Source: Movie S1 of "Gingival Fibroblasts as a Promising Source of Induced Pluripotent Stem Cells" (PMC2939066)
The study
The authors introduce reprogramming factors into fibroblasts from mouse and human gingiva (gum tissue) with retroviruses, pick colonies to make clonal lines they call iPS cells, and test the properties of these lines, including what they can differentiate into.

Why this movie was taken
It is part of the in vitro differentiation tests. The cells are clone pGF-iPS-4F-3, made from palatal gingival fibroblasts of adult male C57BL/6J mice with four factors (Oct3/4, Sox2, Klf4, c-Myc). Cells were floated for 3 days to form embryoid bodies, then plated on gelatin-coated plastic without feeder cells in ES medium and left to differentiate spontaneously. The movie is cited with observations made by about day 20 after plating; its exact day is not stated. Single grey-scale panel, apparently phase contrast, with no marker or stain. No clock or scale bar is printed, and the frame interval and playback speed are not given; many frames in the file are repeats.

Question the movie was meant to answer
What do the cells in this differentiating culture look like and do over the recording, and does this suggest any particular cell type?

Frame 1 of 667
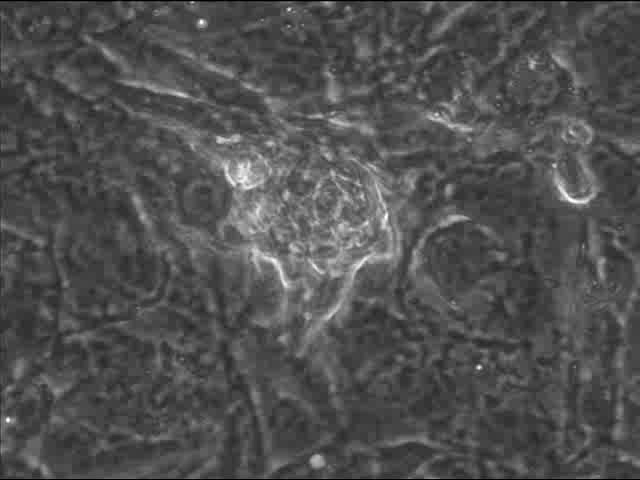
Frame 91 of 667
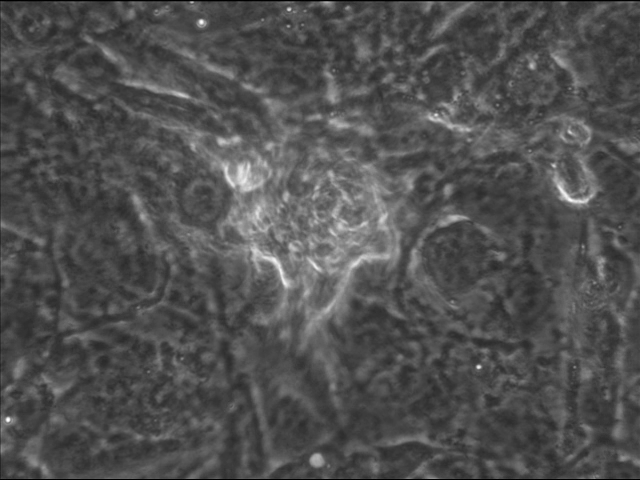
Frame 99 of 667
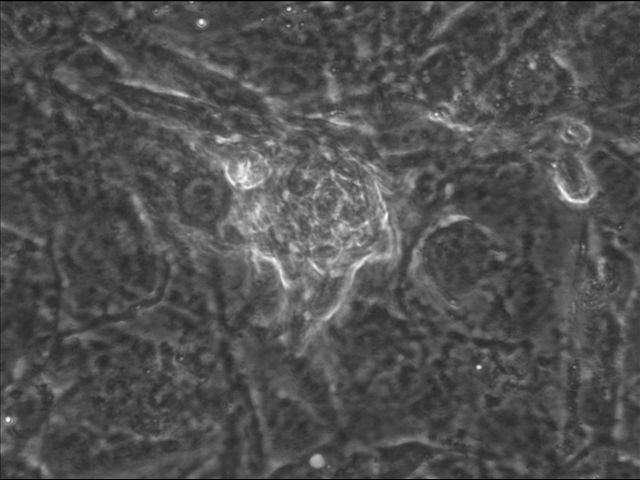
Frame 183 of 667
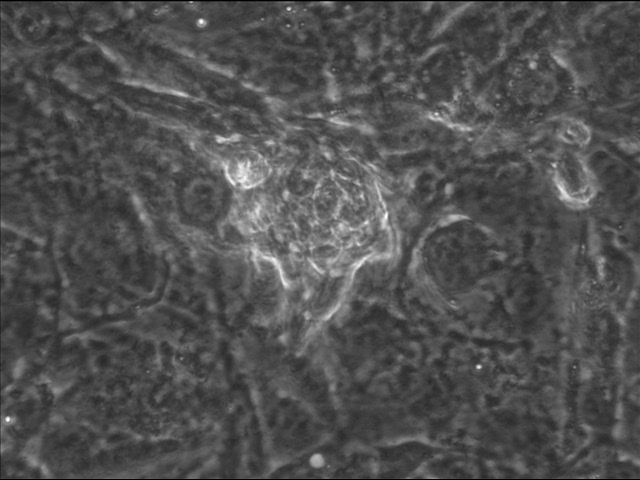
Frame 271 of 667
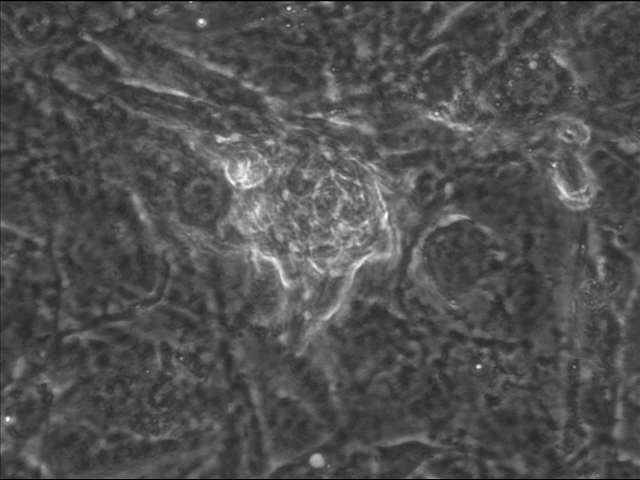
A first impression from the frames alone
One mass contracts spontaneously and repeatedly inside an otherwise quiet outgrowth. Seen: the curved free edge fades or moves inward, the granules smear or shift, and the lower extension is drawn toward the mass. The resting shape then returns (rest 99, 271, 369, 543, 647; contracted 91, 279, 361, 378, 529, 661). Distant cells stay sharp, which rules out stage movement. Known: spontaneous, roughly even beating in mouse embryoid-body outgrowths is typical of cardiomyocytes. Inference: an immature cardiomyocyte-like cluster is the best fit, and it is notable because the starting cells were adult gingival fibroblasts. Skeletal or smooth muscle-like cells remain possible. No second beating focus is evident in the field, so the fate appears patchy.

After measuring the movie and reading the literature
Beating heart-like cell clump tugs its neighbours
In one movie, a clump of cells grown from reprogrammed mouse gum cells twitches about 30 times and pulls on the cells around it; the source paper already shows this and calls it beating heart muscle, although this clump was not tested to prove that.

No test of cell identity was made on this clump in the source paper, and none can be made from an unstained movie. What can be checked is contraction, and that is real. Thirty twitches are detected in 86 distinct exposures. In 26 of 30 the clump, its bright left body and its lower extension move inwards beyond twice resting noise; the other four are too weak to score and none goes outwards. Four of four rest/contracted pairs show shortening inside the clump and none in two distant areas. Motion is 4.0-5.1 pixels at the 99th percentile against 0.17 in a resting control. The clump blurs when contracted while distant cells and debris stay sharp. Stage movement, focus and compression do not explain this.

The outgrowth is not wholly quiet. The round body moves inwards in 25 of 30 twitches, the upper-left band in 26, and corners in 18 to 21. I infer passive tugging through attached tissue. No independent second focus was found, but injected test motion shows that the method would miss one much below 0.4 pixels, or one locked to the clump. One field cannot show patchiness across the dish.

Spacing is near-regular: mostly three, sometimes two exposures (CV 0.17 against a shuffled 0.42). Against this, regularity is not significant when only the 23 larger twitches are counted (p=0.30), and the raw-amplitude spectrum fails its shuffle limit. Twitch size varies widely; alternation is not significant, and simple undersampling does not reproduce the sizes. Playback speed is unknown, so no rate is claimed.

A cardiomyocyte-like cluster is still the best explanation, about 0.88, mainly because mouse iPS embryoid bodies commonly beat: 59% by day 14 in one study, and from days 8-9 with cardiac electrophysiology and drug responses in another. Skeletal muscle remains possible. Smooth muscle is less likely, but without a clock the short duty cycle (37% of exposures) is weak evidence against it.

The paper already reports this: clumps pulsating by day 20, 'suggesting' cardiomyocytes, with the same field in Fig. 3H. Its legends state the identity more firmly than its text, and its antibodies included no cardiac one. Adult gingival origin is the paper's own headline. Only the measurements here are additional. Troponin T and MyoD staining of a beating clump would settle identity. The finding is real, ordinary and already in the source paper.

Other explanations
1) Skeletal-muscle-like twitching, about 0.07. For: brief twitches, unequal apparent size; regularity not robust to dropping weak twitches; the paper shows striated muscle in an mGF-iPS-3F-1 teratoma, not this clone. Against: near-regular spacing of all detected twitches, compact clump without visible myotubes, usual culture behaviour. Not excluded; MyoD/myogenin untested.
2) Smooth-muscle-like contraction, about 0.04. For: alpha-SMA-positive cells in clone pGF-iPS-4F-1; no time scale. Against, weakly: only 32 of 86 exposures (37%) are above 0.3 px and 29 of 30 elevated episodes last one exposure. Without a clock this does not exclude slow contraction.
3) Vibration, refocus or compression, under 0.01: convergent flow, sharp distant regions, control motion far smaller, 0 of 30 events outward.
4) An independent second focus: none of about 0.4 px or more found; smaller, or locked to the mass, not excluded.
5) Unequal beats as sampling or true strong/weak beating: sizes range 0.2-5.6 px. No significant alternation (lag-1 r -0.13 log, p=0.30; raw -0.19, p=0.21). A constant-size sin-squared twitch predicts median 3.3-3.7 px, observed 1.1, so simple undersampling fails. Undecided.

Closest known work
PMC2939066 (source, opened): same field, same movie, same conclusion; no beat measurement or cardiac test found. What is left is only the measurement made here.
PMC3827186 (passages opened): mouse iPS embryoid bodies, 59% beating at 14 days, with troponin C and beta-MHC transcripts; different line, markers measured.
PMC4445302 (passages opened): mouse iPS cardiomyocytes, beating from days 8-9, action potentials and isoproterenol/carbachol responses; purified by alpha-MHC-driven selection.
PMC10410907 (passages opened): human iPS from donor-matched dermal, buccal and gingival fibroblasts; the passages read contain no beating cells; different species and question.
PMC3984432 (search listing only): video correlation of beating in single human iPS cardiomyocytes; a related method.

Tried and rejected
Stage motion, refocus and codec refreshes as cause: rejected. Independent second focus: none found at roughly 0.4 px or more, checked by injection. Constant-size sin-squared twitch with undersampling: poor fit. Strong/weak alternation: not significant. Absolute rate: not recoverable. Against regular beating: raw-amplitude spectrum fails the shuffle limit, and the interval test fails at threshold 0.5. Corrected from the first draft: residual motion up to 0.19 px includes the lower extension and rim, not only the mass, and smooth muscle is less firmly opposed than first stated. Literature searches found no other gingival iPS beating culture and no useful skeletal-twitch comparison.

